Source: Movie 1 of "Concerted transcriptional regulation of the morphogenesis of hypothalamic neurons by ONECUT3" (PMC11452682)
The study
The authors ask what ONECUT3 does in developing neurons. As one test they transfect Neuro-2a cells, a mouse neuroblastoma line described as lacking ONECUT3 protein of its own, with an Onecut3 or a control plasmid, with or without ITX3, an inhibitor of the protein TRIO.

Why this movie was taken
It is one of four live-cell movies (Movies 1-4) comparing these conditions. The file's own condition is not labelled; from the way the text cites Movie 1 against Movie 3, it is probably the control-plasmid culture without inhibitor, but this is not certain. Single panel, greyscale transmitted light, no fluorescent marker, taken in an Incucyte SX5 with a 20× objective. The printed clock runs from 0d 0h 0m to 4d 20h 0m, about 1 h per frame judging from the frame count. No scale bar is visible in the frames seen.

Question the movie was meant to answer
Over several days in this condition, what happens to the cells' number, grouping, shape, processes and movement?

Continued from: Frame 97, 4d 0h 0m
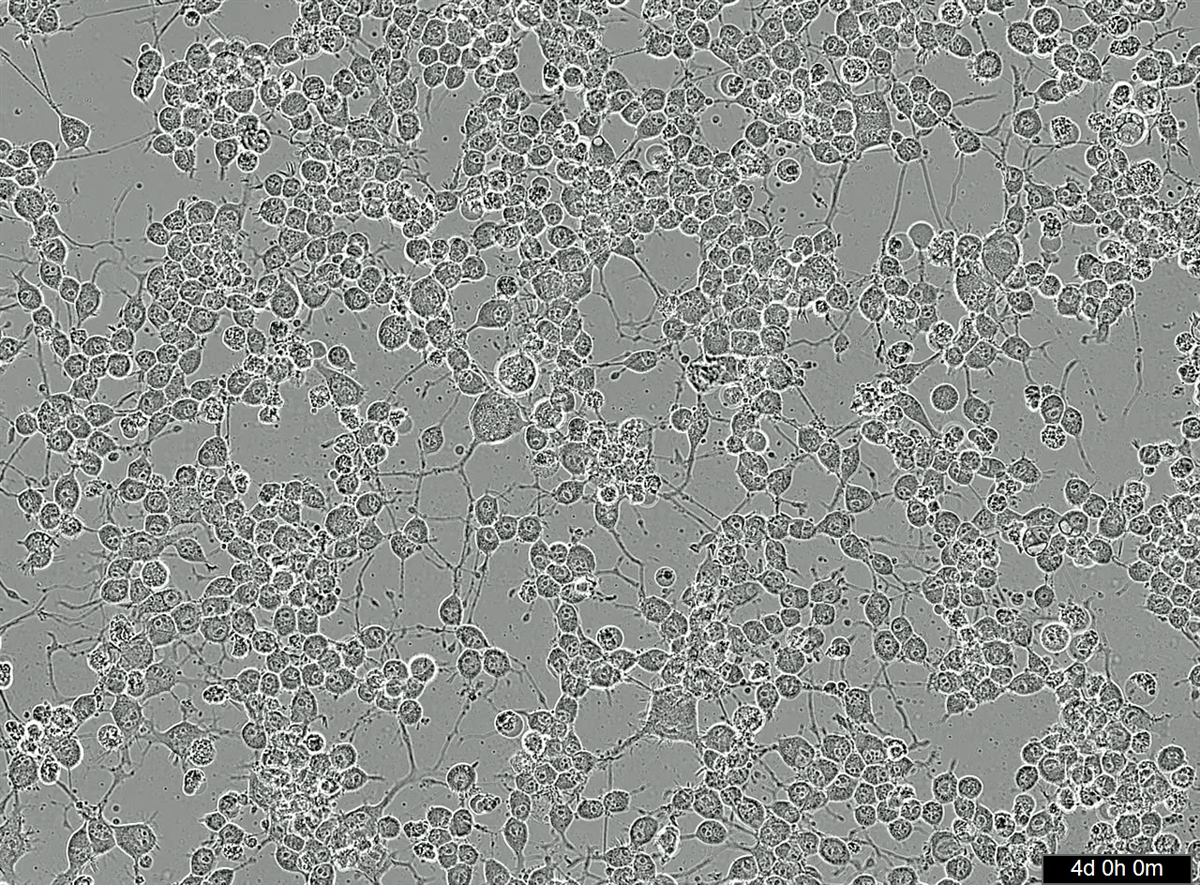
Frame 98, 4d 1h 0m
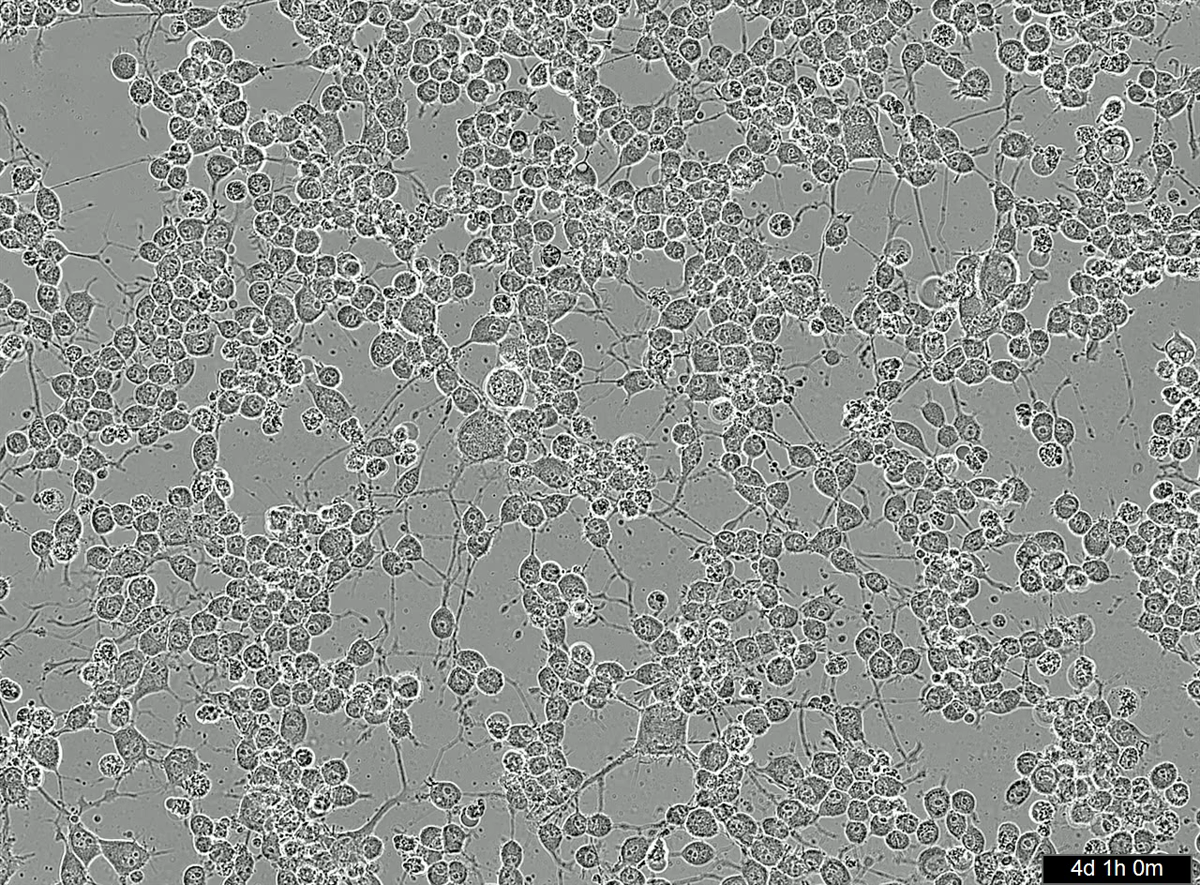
Mitosis still appears to be producing new cells late in this culture. The smooth sphere in the right-hand cluster is replaced by two smaller cells side by side, one already elongated with fine adhesive spikes. This fits cytokinesis and rapid daughter respreading, and strengthens the mitotic reading, though cleavage itself fell between frames. With granular bodies still throughout the islands, division probably continues alongside loss, with no clear net change in number.

The large, clear vacuoles in the nearby cells are no longer recognisable. Those cells now form a compact, rounded group, so the vacuoles may have collapsed or fused with the surface, or their cells may have been lost or covered.

The central giant becomes still rounder and its shared stem looks thinner, while the downward strands remain, suggesting contraction against surviving anchors. The beaded thread in the right-hand gap also persists, so this process has not fully degenerated. The whole field shifts together between frames, so that displacement is not migration.

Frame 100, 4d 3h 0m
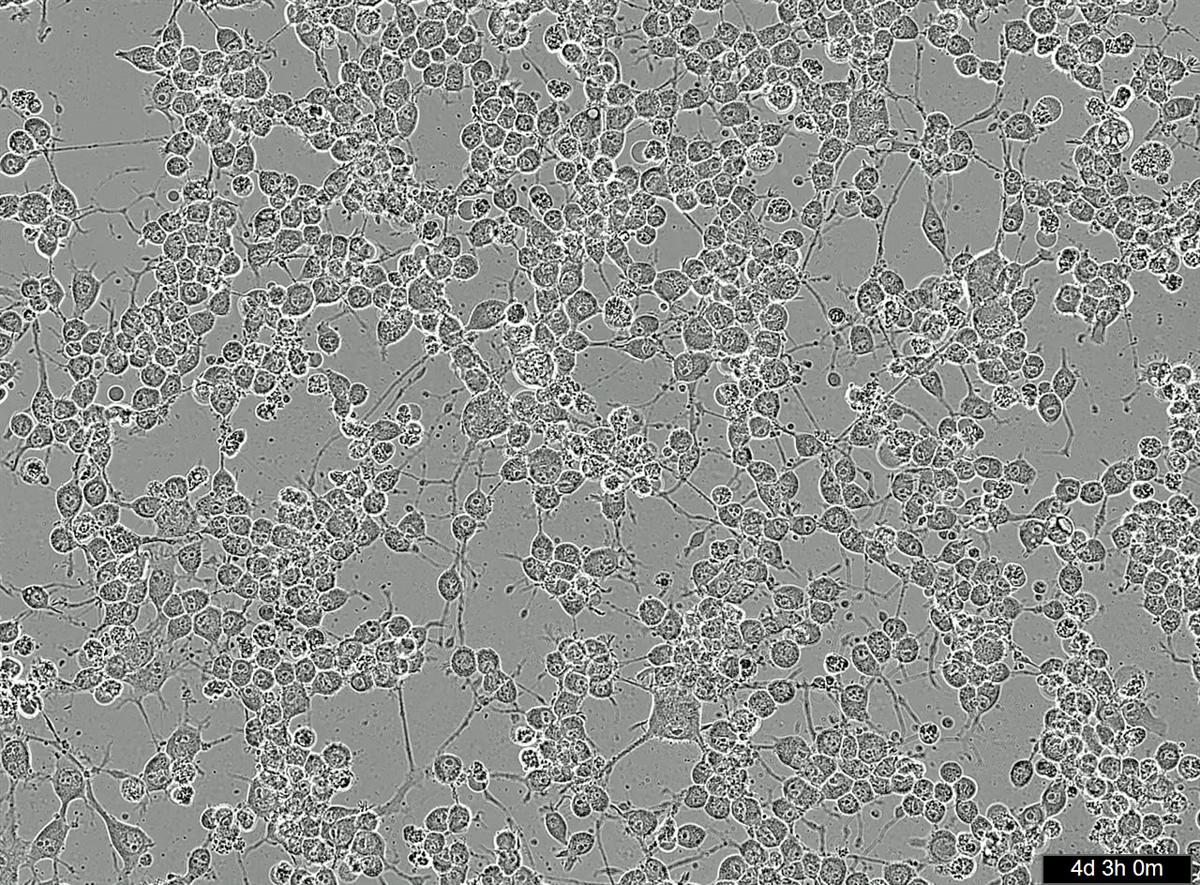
Mitosis can now be followed through its rounding phase. An elongated cell beside the central gap, still attached and tapered at 4d 1h, is a smooth sphere by 2h, and at 3h at least two smaller cells lie together there, with a third small round body touching them. Loss of adhesion with cortical contraction, then cleavage and daughter respreading, fits this two-hour course, though cleavage itself fell between frames. Even an extended cell can therefore probably re-enter division late in the culture.

The central giant re-extends: its stem is thick again by 2h and still feeds the branched downward strands at 3h, so the thinning at 4d 1h was transient. The bright-rimmed cell above it becomes more coarsely vesiculated by 3h but stays intact, consistent with slow degeneration.

In the gap near the right side, a spindle-shaped soma appears among the taut strands at 2h and lies closer to the large cells by 3h, probably by migrating along them. Overall number shows no clear net change.

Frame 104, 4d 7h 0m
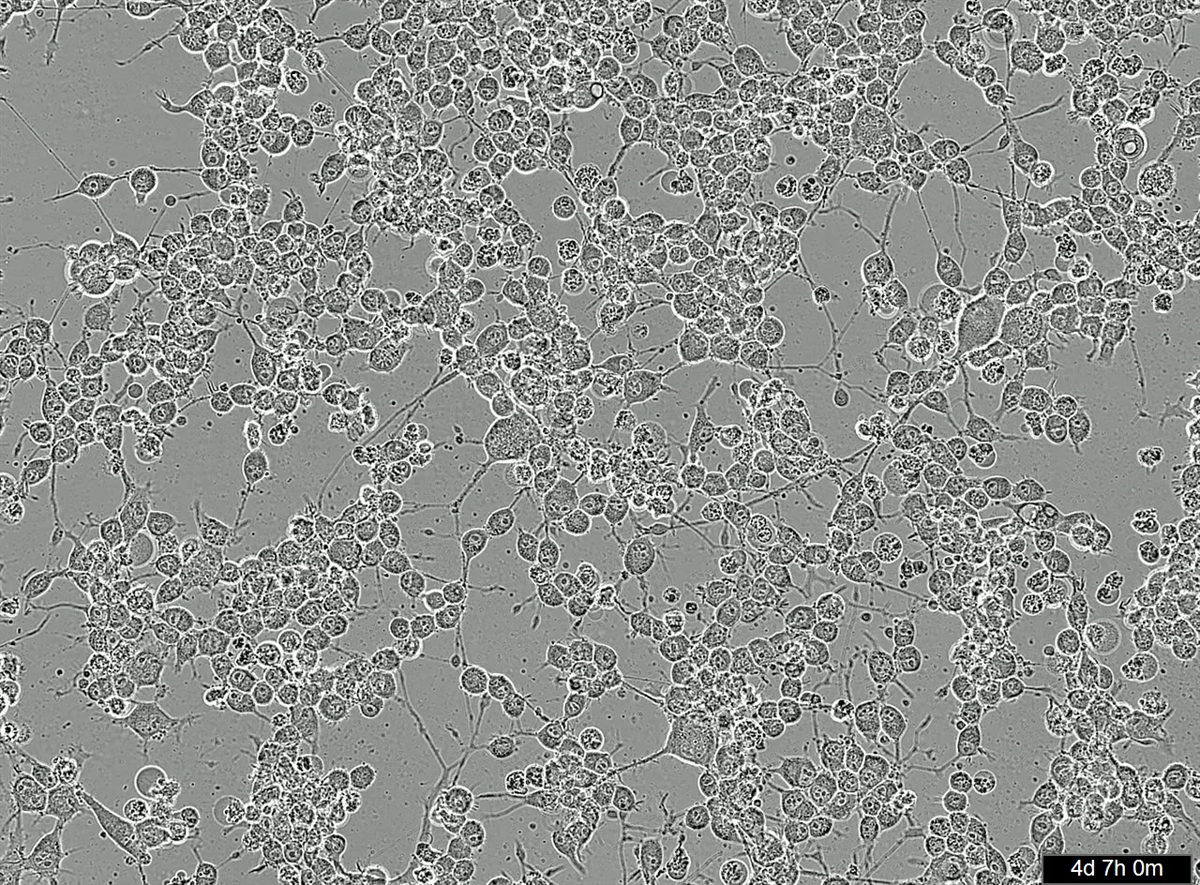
The islands are under tension, and a cell bridge now gives way. At 4d 3h and 4h a chain of cells links the lower-right island to its neighbour at the right edge. By 5h it has parted, and its cells recoil toward the vacuolated cell and bunch up by 6h. By 7h they have partly respread without rejoining. A weakened adhesive anchor probably failed under actomyosin pull, so contacts that built the network can also break. Bare substrate is also widening slowly through the left of the culture.

Lytic death continues in places. Beside the two right-hand giants, where a clear blister had already formed, a granular cell carries a large, balloon-like blister by 5-7h; similar pale blisters appear elsewhere. Water entry through a failing membrane, as in secondary necrosis, is likely.

A tapered cell near the right gap draws in its process over about four hours and joins a compact group. The spindle cell above the giants holds position and keeps its long process, so its earlier approach has stalled. The central giant keeps a tapered stem. Net number shows no clear change.

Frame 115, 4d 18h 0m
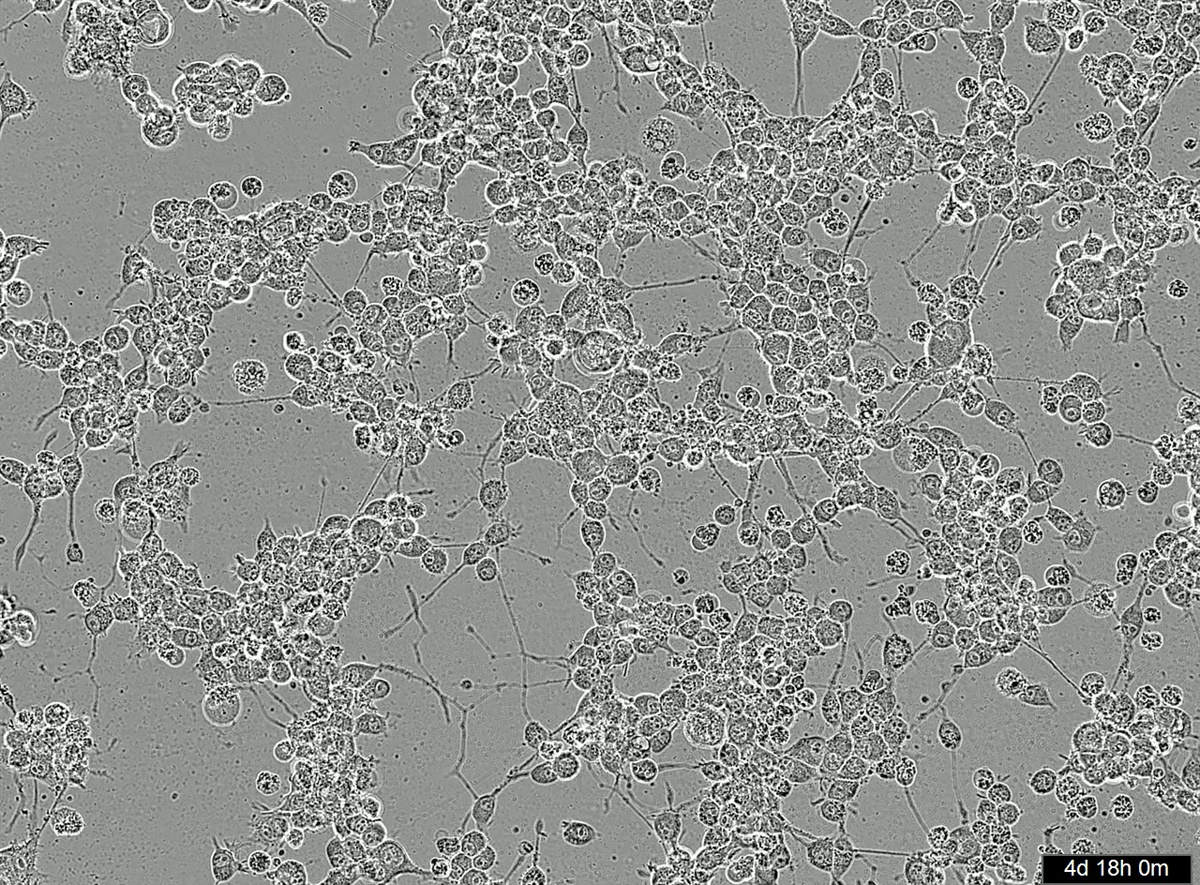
The network is breaking into compact islands as cell-cell adhesion and contraction probably outweigh attachment to the substrate. In the upper left, a granular clump stands apart by 9h and drifts away. A second group has rounded into a smooth-edged aggregate by 18h, with bare substrate behind. The left and lower-central gaps widen as well, so attached coverage falls; death and detachment may now exceed division, though compaction alone would also expose substrate.

In the lower-central gap, somata withdraw but thin forked strands persist, which fits stretching between surviving anchors rather than new outgrowth. Some repair continues: in the gap left by the broken bridge, a cell holds a Y-shaped process at 11–12h, largely lost by 16h, and by 18h another taut process reaches the lower-right island.

One of the paired right-hand giants is no longer recognisable after a clear blister appears beside its partner around 12h, suggesting lytic loss. The central giant cannot be identified confidently by 18h, so its fate is open.

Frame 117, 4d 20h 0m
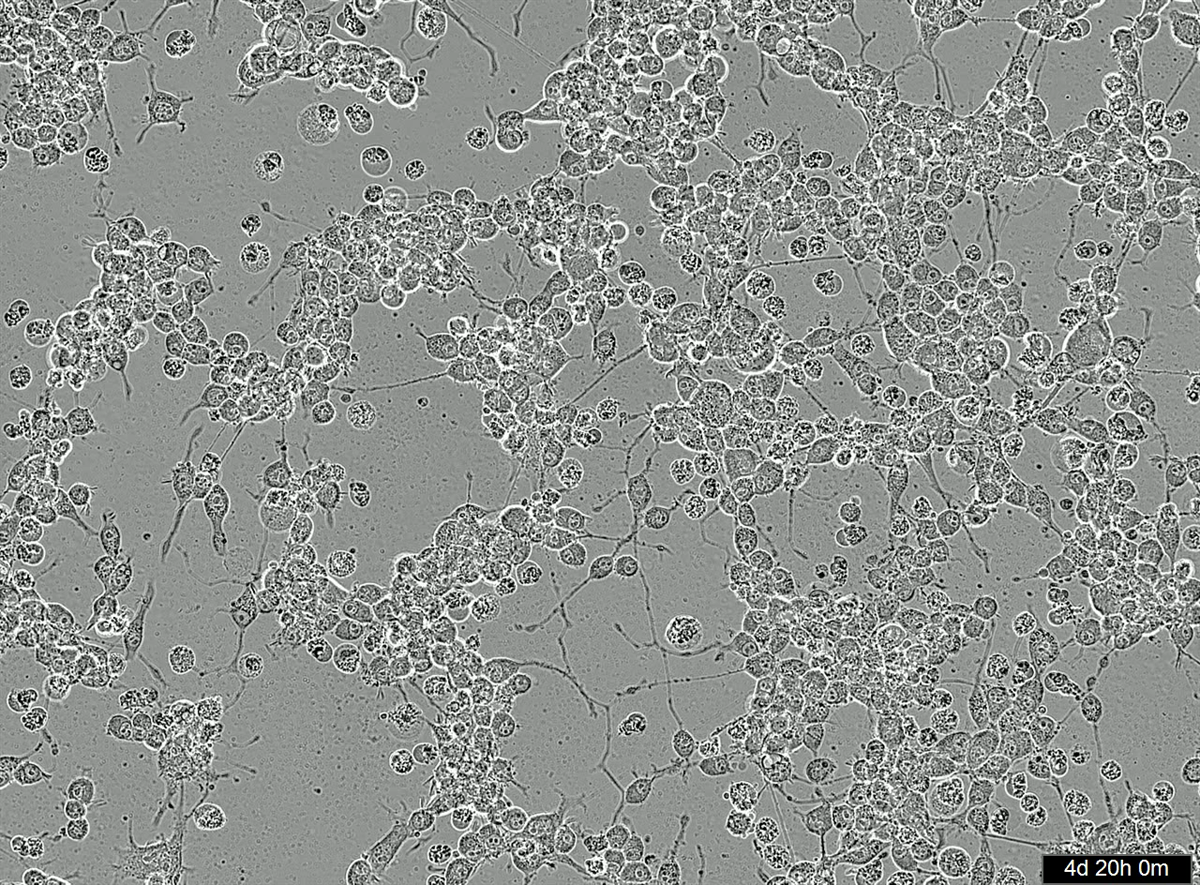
The culture ends as a fragmented network in which attachment to the substrate is weakening unevenly. The upper-left aggregate is not permanently compact: it opens from a smooth-edged ball into a ragged band by 19h and changes angle by 20h, so it is probably held loosely at a few points. The granular clump beside it is no longer in its place. More round, granular cells lie loose in the gaps by 20h. Most are probably dying or detached, although the whole field jumps sideways after 19h, so plate movement may have dislodged or carried them.

Other anchors hold. The surviving right-hand giant stays broad and attached, and the forked strands in the lower-central gap persist, consistent with tension on stable contacts.

Overall, these cells multiplied, joined into islands and plateaued, then partly broke apart amid death. Individual cells made long processes, but frequent retraction and rounding give no evidence of lasting, population-wide neuronal differentiation.

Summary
Neuro-2a cells are cycling neuroblastoma cells that can also build neuron-like processes. Protrusion, adhesion and contraction together set their shape, and mitosis requires rounding. At 0h they are sparse, and some already bear long processes. Through about 2d 12h they multiply, while crawling and process contacts bridge gaps and join clumps into islands and then a network. Coverage stops rising by about 3d 3h, when granular, fragmenting cells are widespread, although probable divisions continue to at least 4d 3h. Long processes extend, partly by soma towing, and some last a day or more, but many are lost when cells round, retract or slide back along them. Giant cells round and then either give pairs or respread singly. Coverage slips from about 3d 20h, and from 4d 5h, when a cell bridge breaks and recoils, cohesion and contraction probably begin to overcome substrate anchorage. By 4d 18h–20h the left side has opened into compact islands with loose granular cells, while the right remains densely connected. Depleted medium and crowding are plausible, untested causes.

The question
The movie answers most of this. Cell-like objects, debris included, rise about twofold by 1d 6h and fourfold by 2d 12h, level off near 3d 18h at about five times the start, and fall by roughly a seventh by 4d 18h; compaction and debris make the last step uncertain. Grouping goes from scattered clumps (0h) to a network (3d 3h) and then compacted islands (4d 20h). Most cells stay compact with short processes, while a minority become spindle-shaped or branched, and extended shape is often reversible (3d 14h–17h; 4d 1h–3h). Movement includes local crawling, soma towing and late island retraction. Nothing shows lasting, population-wide differentiation. The companion movies help place the condition: needle-like crystals, probably precipitated inhibitor, build up in Movies 2 and 4 but not here or in Movie 3, and Movie 3's sparser cells grow much longer, branching processes. This fits Movie 1 as the control without ITX3 and Movie 3 as Onecut3. With one field each and different starting densities, the comparison cannot size an effect of ONECUT3 or TRIO.

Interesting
Oversized cells differ in how rounding ends. Lower-left spheres last one to two hours and are replaced by touching pairs at 3d 5h, 8h and 9h. The central giant respreads singly at 2d 22h, and another stays round from 3d 5h to 10h before flattening as one body. Long rounding may therefore mark failed division that maintains giants. Their spheres are nearly twice the diameter of ordinary ones. Confidence is fairly high for the pairs and low for ploidy; test with H2B and membrane reporters, frames every few minutes and DNA-content measurement.

Process length can change because the soma moves. At 0d 13h–17h a soma travels about five soma widths from a fixed tip, lengthening its process; from 3d 10h to 19h the polarised giant slides about one soma length into its own shaft, shortening it. Neurite length could therefore partly report migration and adhesion rather than growth-cone advance. Confidence is high for the geometry and low for the mechanism; test by tracking soma and tip separately, with microtubule and adhesion reporters, myosin inhibition and laser cutting.

Extended cells seem able to divide. The neurite-bearing cell is a sphere at 0d 3h, with two small cells on its path by 6h; an elongated cell rounds at 4d 2h and is replaced by at least two at 3h. Extended morphology would then be a poor marker of commitment. Confidence is moderate, as cleavage was not seen; test with FUCCI, lineage tracking and later neuronal-marker staining.

